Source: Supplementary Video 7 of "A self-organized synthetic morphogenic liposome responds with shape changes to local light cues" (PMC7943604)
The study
The authors build cell-free, cell-sized lipid vesicles containing a dynamic microtubule aster (pig brain tubulin, centrosomes purified from human KE-37 cells) and a light-switchable signalling system. 488 nm light makes membrane-bound C2-iLID bind the kinase SspB-AuroraB. The kinase phosphorylates stathmin, a tubulin-sequestering protein; a phosphatase (PPλ) reverses this.

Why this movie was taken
It tests local illumination of an osmotically deflated (deformable) vesicle that starts star-like, with small distributed protrusions. Left: confocal tubulin-Alexa647 fluorescence in inverted green (darker = more tubulin), overlaid in blue with SspB-AuroraB-Alexa488 translocation signal. Right: transmission image (grey) with the vesicle outline coloured by local membrane curvature; the colour scale is not given. Tubulin is seen only in the confocal plane; transmission also helps follow out-of-focus protrusions. The printed clock runs from -100 to 535 s (64 frames, on average about 10 s apart); continuous local irradiation of the upper right quadrant starts at 0 s. Scale bar probably 10 µm (from the matching figure).

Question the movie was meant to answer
Does local illumination change the vesicle's shape, its protrusions or its aster, and if so where and when?

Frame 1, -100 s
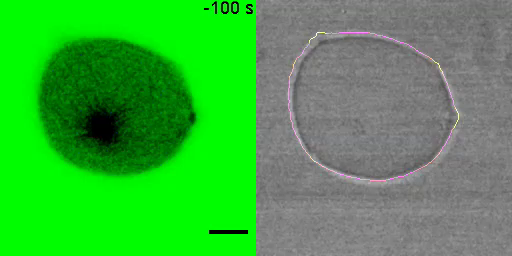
The vesicle is a minimal stand-in for a cell: a slack lipid membrane enclosing centrosome-nucleated microtubules, soluble tubulin and a kinase-phosphatase switch. Microtubules polymerize from the centrosome and can push on the membrane, which deflation has left with spare area to deform. How far they grow depends on free tubulin. Stathmin binds tubulin dimers and withholds them, and phosphorylation lowers its affinity for tubulin (PMC7138840); AuroraB gathered at the membrane by light should therefore release tubulin, while PPλ in the lumen restores the sequestering form. The experiment asks whether a signal on one side can bias growth and reshape the vesicle there.

The system is still in the dark. No AuroraB signal is shown at all, in lumen or membrane, because seeing the kinase takes the same light that recruits it; its position is unknown, and stathmin is presumably largely unphosphorylated. Much of the tubulin forms a diffuse pool filling the lumen, and the aster is a compact, dense focus with short radiating fibres, lying off-centre on the side away from the quadrant to be lit. The vesicle, about 42 by 36 µm if the bar is 10 µm, is elongated with a few slight corners. One carries a tubulin-rich spot at its tip, probably microtubule ends or a bundle pushing there, though no continuous fibre links it to the aster in this plane.

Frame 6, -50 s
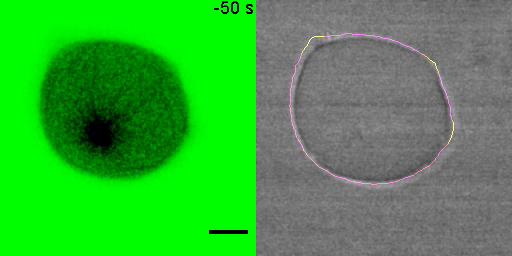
Still in the dark, the vesicle is already remodelling: it loses one of its small microtubule-supported corners. The tubulin-rich spot at the tip on the side opposite the aster persists until about -80 s, weakens at -70 s and is gone by -60 s. Meanwhile the membrane there draws in by about 1 µm, and the sharp point becomes a blunter bend about 3 µm further along the rim, away from the quadrant to be lit. Depolymerization (catastrophe) of the supporting microtubules would explain this, with membrane tension pulling the unsupported tip back. The bundle may instead have swung out of the confocal plane, since a bend remains in transmission, though the blunting favours at least some loss of push.

The other two corners stay, so the change is local. The aster remains compact and shifts about a micrometre or two away from the quadrant to be lit, partly with drift of the whole vesicle. AuroraB is not yet shown. Small protrusions therefore come, slide and go without the light signal, a baseline against which any light response must be judged.

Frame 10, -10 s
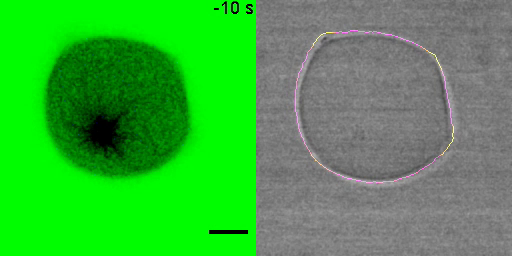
Still without signalling, the vesicle rounds up while keeping its three corners. Its long axis shortens by about 1 µm as the wall nearest the aster draws in, and its short axis lengthens slightly, so tension is probably pulling an elongated shape toward a circle. The two corners on the side facing away from the aster spread apart, and the nearly straight membrane between them lengthens from about 19 to 22 µm. Most of this is the unlit corner sliding nearly 3 µm further from the quadrant to be lit. Slack membrane held out at a few points would do this if the supporting microtubule tips slid or were replaced, though slow rotation of the vesicle could contribute.

The aster stays in place while its fibres rearrange. One thin fibre extends toward the far side at -30 s and is weaker by -20 s; by -10 s coarser, tapered spikes project instead, two of them toward that side. This fits dynamic instability, probably with some bundling, but fibres swinging through the confocal plane would look similar.

AuroraB is still not shown. Over the 90 s of darkness one corner has slid about 5 to 6 µm, roughly 0.06 µm/s, so sliding and changing aster spikes belong to the dark baseline; a light response must be faster, larger or more directed.

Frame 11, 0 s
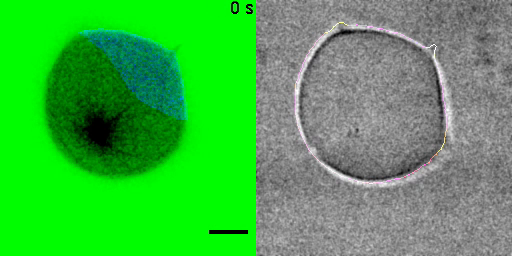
Light now starts recruiting AuroraB, and its signal is slightly stronger along the membrane of the lit quadrant than in the adjacent lumen, as expected if C2-iLID has begun capturing it. The sharp inner edge of the signal is the limit of the scanned region, not a kinase boundary. Any phosphorylation of stathmin can only just be beginning.

Within the lit quadrant, the existing corner farthest from the aster sharpens into a thin protrusion about 2.5 µm long containing tubulin, so microtubules probably support it. Growing that far in 10 s would be fast for purified tubulin. More likely, microtubules already pressing there deformed the slack membrane abruptly, or a protrusion moved into focus. Timing alone therefore does not make it a light response.

The other corner next to the lit region forms a small bump, while the third becomes blunter. The aster shifts only about 1 µm away from the lit side, within the dark baseline, and keeps a spike pointing toward that side.

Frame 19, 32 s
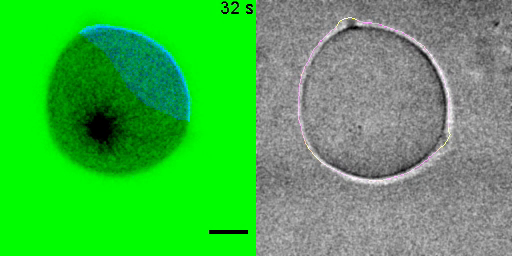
AuroraB now clearly accumulates on the lit membrane. Its rim brightens within 4 s, nears its plateau by 8 to 12 s and holds to 32 s at about two and a half times the luminal signal beside it. That luminal signal does not visibly fall, so the captured kinase is a small part of the pool or is replaced by diffusion from the rest of the lumen. Recruitment is therefore fast; stathmin phosphorylation and tubulin release are not visible here and probably lag behind it.

The aster shows no clear growth: it stays compact and off-centre, and its spike toward the lit side is gone by 4 s. Luminal tubulin dims by about a tenth, which bleaching under the faster imaging would explain. The thin protrusion in the lit quadrant has also collapsed by 4 s, in both views, and the wall relaxes into a smooth arc. Catastrophe, buckling or slipping of its microtubules would remove the push and let membrane tension round the wall. This is opposite to the expected growth and too early to credit to signalling.

The other two corners persist: the one just inside the lit region's edge stays about 2.5 µm high as it becomes a bump about 5 µm wide, and the one just outside it sharpens up to about 28 s. Both changes are still near baseline size.

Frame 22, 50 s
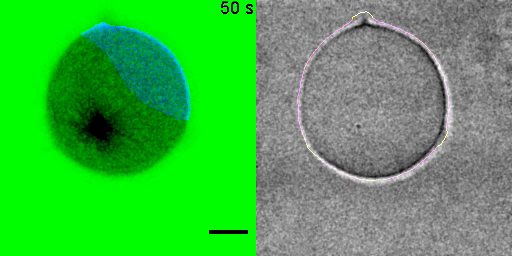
The one surviving protrusion inside the lit quadrant sharpens and slides further into it. From 32 to 50 s its tip travels about 4 µm along the rim but gains only about 0.5 µm in height above the round wall, most of it by 36 s, while the broad bump becomes a peak. Microtubules pivoting or sliding along the slack membrane probably carry the tip sideways, since polymerization alone would push it outward. Faint tubulin haze beyond the rim from 40 s suggests that the protrusion contains tubulin and lies partly out of focus.

AuroraB stays recruited, including on the membrane of this protrusion, without clear further accumulation. At about 0.2 µm/s the sideways movement is roughly three times faster than the fastest corner in the dark and is directed into the signalling zone, so it could be an early response, but a single tip is weak evidence.

The aster holds its position. It extends one thin fibre toward the protrusion's side at 36 s, which is lost from view by 40 s, and shows no sustained growth toward the light. The unlit corner softens a little.

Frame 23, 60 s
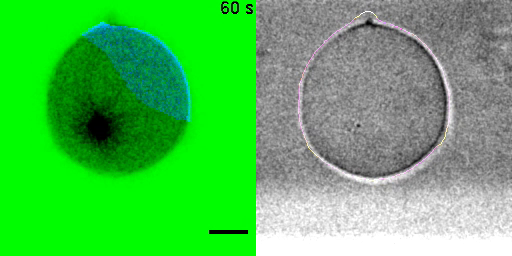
The surviving protrusion persists and shifts only slightly farther into the lit quadrant. Its tip moves about 1 µm along the rim without clearly pushing farther out, and part of that is drift of the whole vesicle, so the fast phase of the last 20 s has nearly stalled. Tubulin haze beyond the rim is a little clearer and follows the tip seen in transmission, while the in-focus membrane peak stays behind. This supports a microtubule-containing protrusion lying partly out of the confocal plane.

Outside the lit region, the corner on the side facing away from the aster softens, its membrane drawing in by less than 1 µm. That is within the dark baseline and could reflect weaker microtubule push there.

AuroraB remains on the lit membrane without obvious further gain. The aster stays put and looks rounder, its coarser spikes replaced by short fine fibres. After a minute of recruitment, any tubulin freed from stathmin has produced no visible growth toward the light in this plane.

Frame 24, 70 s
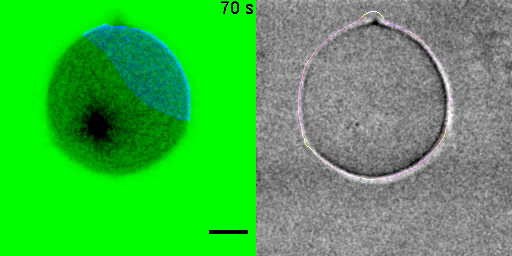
The surviving protrusion resumes its slide into the lit quadrant. Its tip moves about 1.5 µm along the rim in 10 s without clearly projecting farther, while the vesicle hardly drifts. The stall noted at 60 s was therefore brief. The tubulin haze beyond the rim moves with the tip and is slightly more distinct, consistent with a microtubule bundle pivoting inside a mobile membrane sleeve. Tubulin freed by AuroraB signalling could favour microtubules on this side, but mechanical sliding alone would also explain this step.

The unlit membrane nearest the aster bends more sharply into a tiny corner, probably from short fibres pressing there. The corner on the side facing away from the aster continues to soften. Both changes are within the dark baseline.

AuroraB stays recruited without obvious gain. The aster shifts by about half a micrometre, roughly parallel to the light boundary rather than toward or away from it, and a small dark body in transmission at the aster, possibly the centrosome, moves even less. There is still no sustained fibre growth toward the light in this plane.

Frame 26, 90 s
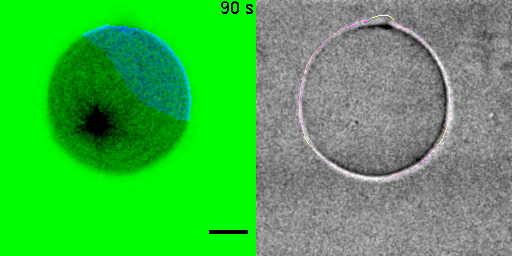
The vesicle's surviving protrusion keeps sliding into the lit quadrant, now leaning as it goes. Its tip moves about 1 µm along the rim by 80 s and nearly 2 µm more by 90 s, with little vesicle drift. It also lowers by up to 1 µm, leaving a gentle slope behind and a steeper front. Tubulin haze beyond the rim follows but becomes more diffuse. This fits supporting microtubules tilting or sliding beneath slack membrane better than net outward polymerization, although part may be moving out of focus. The repeated steps in one direction strengthen a possible light bias, but mechanics alone could still sustain them.

Outside the lit region, the tiny corner near the aster persists at 80 s and softens by 90 s, so that push was transient. The aster regains coarse spikes in several directions, including away from the light, while shifting less than 1 µm toward it. This suggests fibre rearrangement rather than directed growth. AuroraB stays recruited without obvious gain.

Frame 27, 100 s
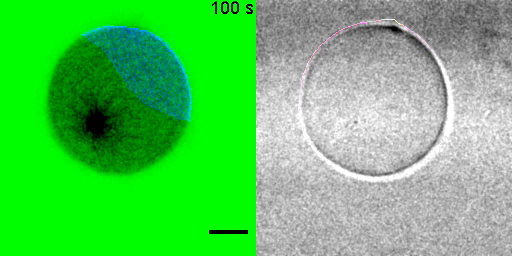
The protrusion keeps sliding into the lit quadrant while losing height. Its tip travels roughly 2 µm farther along the rim and drops by about 1 µm, leaving a low, lopsided shoulder with a short steep front. The rest of the vesicle moves much less, so drift cannot account for this. The tubulin haze beyond the rim is also fainter. Supporting microtubules are therefore probably tilting toward the membrane or shortening, letting tension flatten the sleeve, although tilting out of the focal plane could contribute. Continued sliding keeps a directional bias toward the light possible, but the falling height argues against net outward growth so far.

AuroraB remains on the lit membrane without clear gain. The aster holds position and trades its coarse spikes for finer fibres, some of them pointing away from the light, consistent with continued fibre turnover. The unlit wall shows no new protrusion; its altered contrast in transmission comes from a change in background brightness.

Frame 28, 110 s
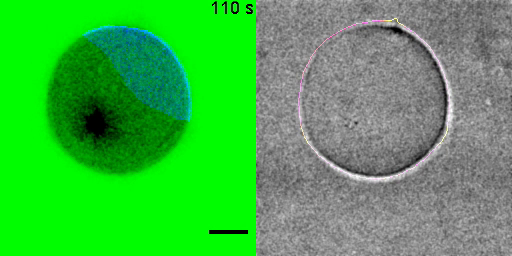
The sliding protrusion slows and narrows. Its low, lopsided shoulder becomes a small pointed nub, less than 1 µm high, with its tip only about 1 µm farther into the lit quadrant, and the dark thickening of the membrane beneath it in transmission shifts by a similar amount. The loss of height seen up to 100 s has therefore paused rather than ended in collapse. A few microtubule ends probably still press on a narrower patch of membrane, while tension flattens the slope left behind. The nub is so small that a slight focus change could also sharpen it, and the tubulin haze beyond the rim is too faint to confirm fibres inside.

Elsewhere the vesicle hardly changes: two shallow bends persist in the unlit wall, without new protrusions. AuroraB stays on the lit membrane without clear gain. The aster holds its off-centre position, its short fibres still rearranging without sustained extension toward the light, so signalling has not yet visibly redirected microtubule growth in this plane.

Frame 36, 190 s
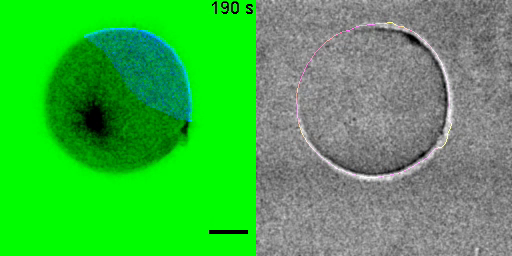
The vesicle builds a new tubulin-rich protrusion on the wall facing away from the aster, right beside the edge of the lit region, at or near the corner that softened around 60-70 s. A thin fibre reaches from the aster toward this wall at 120 s, is clearest at 130 s and fades at 140 s, as the membrane begins to bend. A tubulin spot appears there by 150 s, darkens sharply by 160-170 s and lengthens along the rim toward the lit edge by 190 s, while the bulge grows to about 5 µm wide and 1 µm high. Microtubules have probably reached the slack membrane and bent or bundled along it, though a bundle moving into focus would also darken abruptly.

This persistent protrusion exceeds the dark baseline. Freed tubulin could diffuse past the light's edge, so its position allows a signalling effect without proving one.

The earlier nub flattens by 120 s into a low shoulder, although the membrane thickening beneath it slides about 5 µm further into the lit quadrant, nearly all of it by 150 s, and then stalls. AuroraB stays recruited; the aster remains off-centre without broad growth.

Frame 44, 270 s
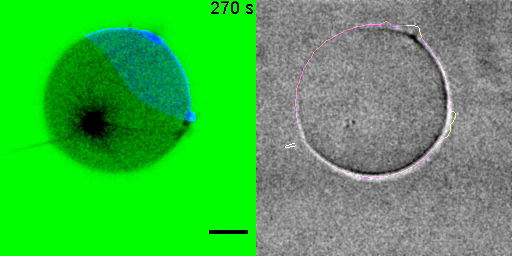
The vesicle now carries microtubule-based protrusions on several sides. Between 200 and 220 s, a thin tubulin-containing protrusion at least 10 µm long appears on the unlit wall nearest the aster. That is too fast for polymerization from the rim, so it probably swung into focus. It then pivots away from the lit quadrant by 260 s, its base moving about 3 to 4 µm along the slack membrane. By 270 s a fibre links it to the aster.

In the lit quadrant, the low shoulder rebuilds from about 210-220 s into a pointed protrusion by 270 s. Tubulin and AuroraB signal rise there together, so microtubules or tubulin-rich lumen are probably filling a membrane sleeve; the stronger kinase signal may only reflect extra or tilted membrane. The protrusion beside the light's edge shifts across it, its tip now AuroraB-rich.

The aster sends a thin fibre about 10 µm toward the near edge of the lit region at 210-250 s, and by 270 s another reaches toward the edge protrusion. Its core looks rounder from 230 s but is no larger relative to the lumen than it was in the first minute of light, so fibres are being exchanged rather than the aster clearly growing. Tubulin freed by signalling and spreading through the lumen could feed growth on several sides, which is not confined to the lit side.

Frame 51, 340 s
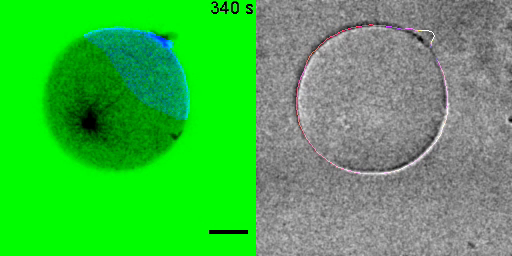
The vesicle keeps its lit protrusion and loses the long unlit one, while the fate of the protrusion at the light's edge is obscured by a focus change. The long protrusion near the aster vanishes from the confocal plane by 280 s and leaves a shallow bend that is gone by 300 s, so it retracted or swung away. At the light's edge the AuroraB-rich tip weakens by about half at 290 s, but a membrane bulge well over 1 µm high is still there at 330 s. It is absent at 340 s, leaving a small tubulin clump.

Between those two frames the rim's transmission contrast inverts, the aster core appears half as large, the vesicle outline shrinks slightly and tubulin beyond the lit protrusion darkens sharply, so the focal plane has probably moved. The bulge's disappearance, the lit protrusion's clearer projection and the smaller aster therefore cannot be taken as growth or retraction.

Before the shift, the lit protrusion slides about 3 µm along the rim with its tubulin and AuroraB signal maintained, and a small bend appears on the lit membrane near the opposite edge of the light at 290-320 s. The aster intermittently sends thin fibres toward the lit side. Slack membrane released by the lost protrusion could feed the lit one, with or without extra tubulin.

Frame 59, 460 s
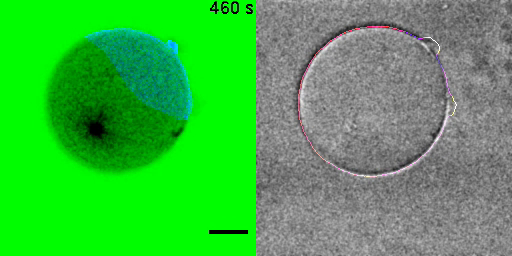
The vesicle keeps its lit-side protrusion and shows a second one just inside the light's edge. The first stays pointed until about 415 s, with a dark tubulin streak on its outer side. The streak appears just beyond its AuroraB patch, but the patch is cut off there by the outer limit of the scanned region, so the two probably share one membrane sleeve. The streak fades at 415 s and is gone by 430 s, and tubulin inside the patch also falls, so its microtubules probably tilted out of focus or partly depolymerized. By 445 s the protrusion is rounder and has slid roughly 2 µm toward the edge beyond vesicle drift; by 460 s its AuroraB patch is smaller.

The second begins as a slight bend at 400-415 s, becomes a point by 445 s and is about 1.5 µm high by 460 s, while the wall between the two flattens as if tented. It lies within a few micrometres of the bulge last seen at the light's edge at 330 s, so it may be that protrusion returning rather than a new one. Only faint tubulin haze marks it in the confocal plane, so microtubule support is likely but unproven. Protrusions now favour the lit side, consistent with locally released tubulin.

The unlit clump persists. The aster loses its thin fibre toward the light, rearranges others and drifts 1-2 µm roughly parallel to the light boundary.

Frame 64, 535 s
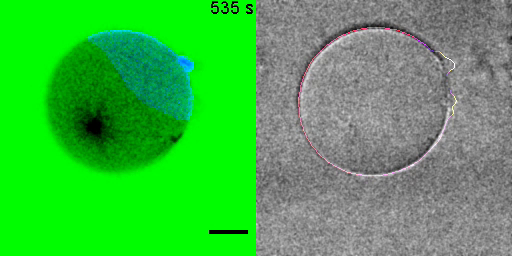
The vesicle brings its two lit-side protrusions together while the unlit wall stays largely smooth. The first slides about 6 µm along the rim toward the second, with little vesicle drift. Most of this happens by 520 s, including a step of about 2 µm after 505 s, and then it nearly stalls. Their tips end about 10 µm apart instead of 16 µm. Microtubules probably carry slack membrane sideways, and membrane tension could favour such convergence.

The first protrusion's AuroraB patch shrinks until 490 s, then enlarges and lengthens as the protrusion sharpens in transmission. More folded membrane in focus would explain this without stronger recruitment, so its supporting bundle probably survived the dimming at 460 s. The second sharpens at 475 s, blunts by 490 s and then fluctuates as a low, broad bump.

The aster exchanges spikes without sustained growth toward the light, and the unlit clump persists. The final lit-side bias fits local tubulin release, but one vesicle with out-of-focus fibres cannot prove it.

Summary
The vesicle couples a signal to a mechanical system: light recruits AuroraB to the membrane, which should phosphorylate stathmin and release tubulin, while aster microtubules push on slack membrane and tension rounds it. In the dark (-100 to -10 s), small corners already appear and fade, one slides about 5 to 6 µm, and the elongated vesicle begins to round up. From 0 s AuroraB accumulates on the lit membrane, near plateau by 12 s, and stays. An early lit protrusion collapses by 4 s. A second slides about 12 µm into the lit quadrant from 32 to 110 s, flattening from about 80 s. A tubulin-rich bulge forms just outside the light's edge by 190 s, and a long protrusion appears on the unlit wall by 220 s and is gone from view by 280 s. The lit protrusion rebuilds from 210-220 s, gaining tubulin, and persists. The edge bulge is last seen at 330 s and disappears at a focus change. Another protrusion rises within the lit region by 460 s, and the two converge by 535 s. The aster stays compact and off-centre throughout, exchanging fibres. Tubulin release itself is never visible.

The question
The movie answers partly. The vesicle changes from distributed corners (-100 s) to protrusions confined to the lit quadrant with a nearly smooth unlit wall (535 s). AuroraB recruitment takes seconds, but shape bias takes minutes: sliding into the light is clear by 90 s, yet protrusions still form outside it at 190-270 s. Lit-side dominance is seen only from about 340 s, and its onset coincides with the focus change, so its timing is uncertain. The aster neither grows persistently nor moves toward the light; it ends about 2 µm farther from the lit side. Causation remains unproven: corners also slide in the dark, rounding starts before the light, much tubulin is out of plane, AuroraB is seen only where the light is scanned, and this is one vesicle without a kinase-dead or unlit control. In the companion movie of a polar vesicle a long protrusion also appears within 50 s of darkness, so protrusions need no light to form.

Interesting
First, one lit protrusion can be followed for 500 s as it travels about 30 µm along the rim through the lit quadrant, finally approaching a second (505-535 s). Protrusions on other walls move the opposite way around the vesicle, so rotation does not explain it. Membrane tension may favour merging, or microtubules may be zippering into bundles. The movement is certain, the cause is not. Fast volumetric imaging at different osmotic tensions would separate these.

Second, a tubulin clump remains at the unlit wall to 535 s after its bulge is lost from view at 340 s, with no visible fibre to the aster. It could be a detached or buckled bundle, or aggregate. I am confident it persists, unsure what it is. Photobleaching would test turnover; cold treatment would test whether it is polymer.

Third, the lit protrusion becomes an AuroraB-rich patch (270 s, 535 s). Tubulin gathers there with the kinase from about 220 s. Folded membrane explains the kinase signal most simply, but high membrane area around little lumen could also concentrate kinase activity and sustain growth. That feedback is a guess. A membrane dye for ratio imaging, a phosphorylation sensor and kinase-dead AuroraB would test it.

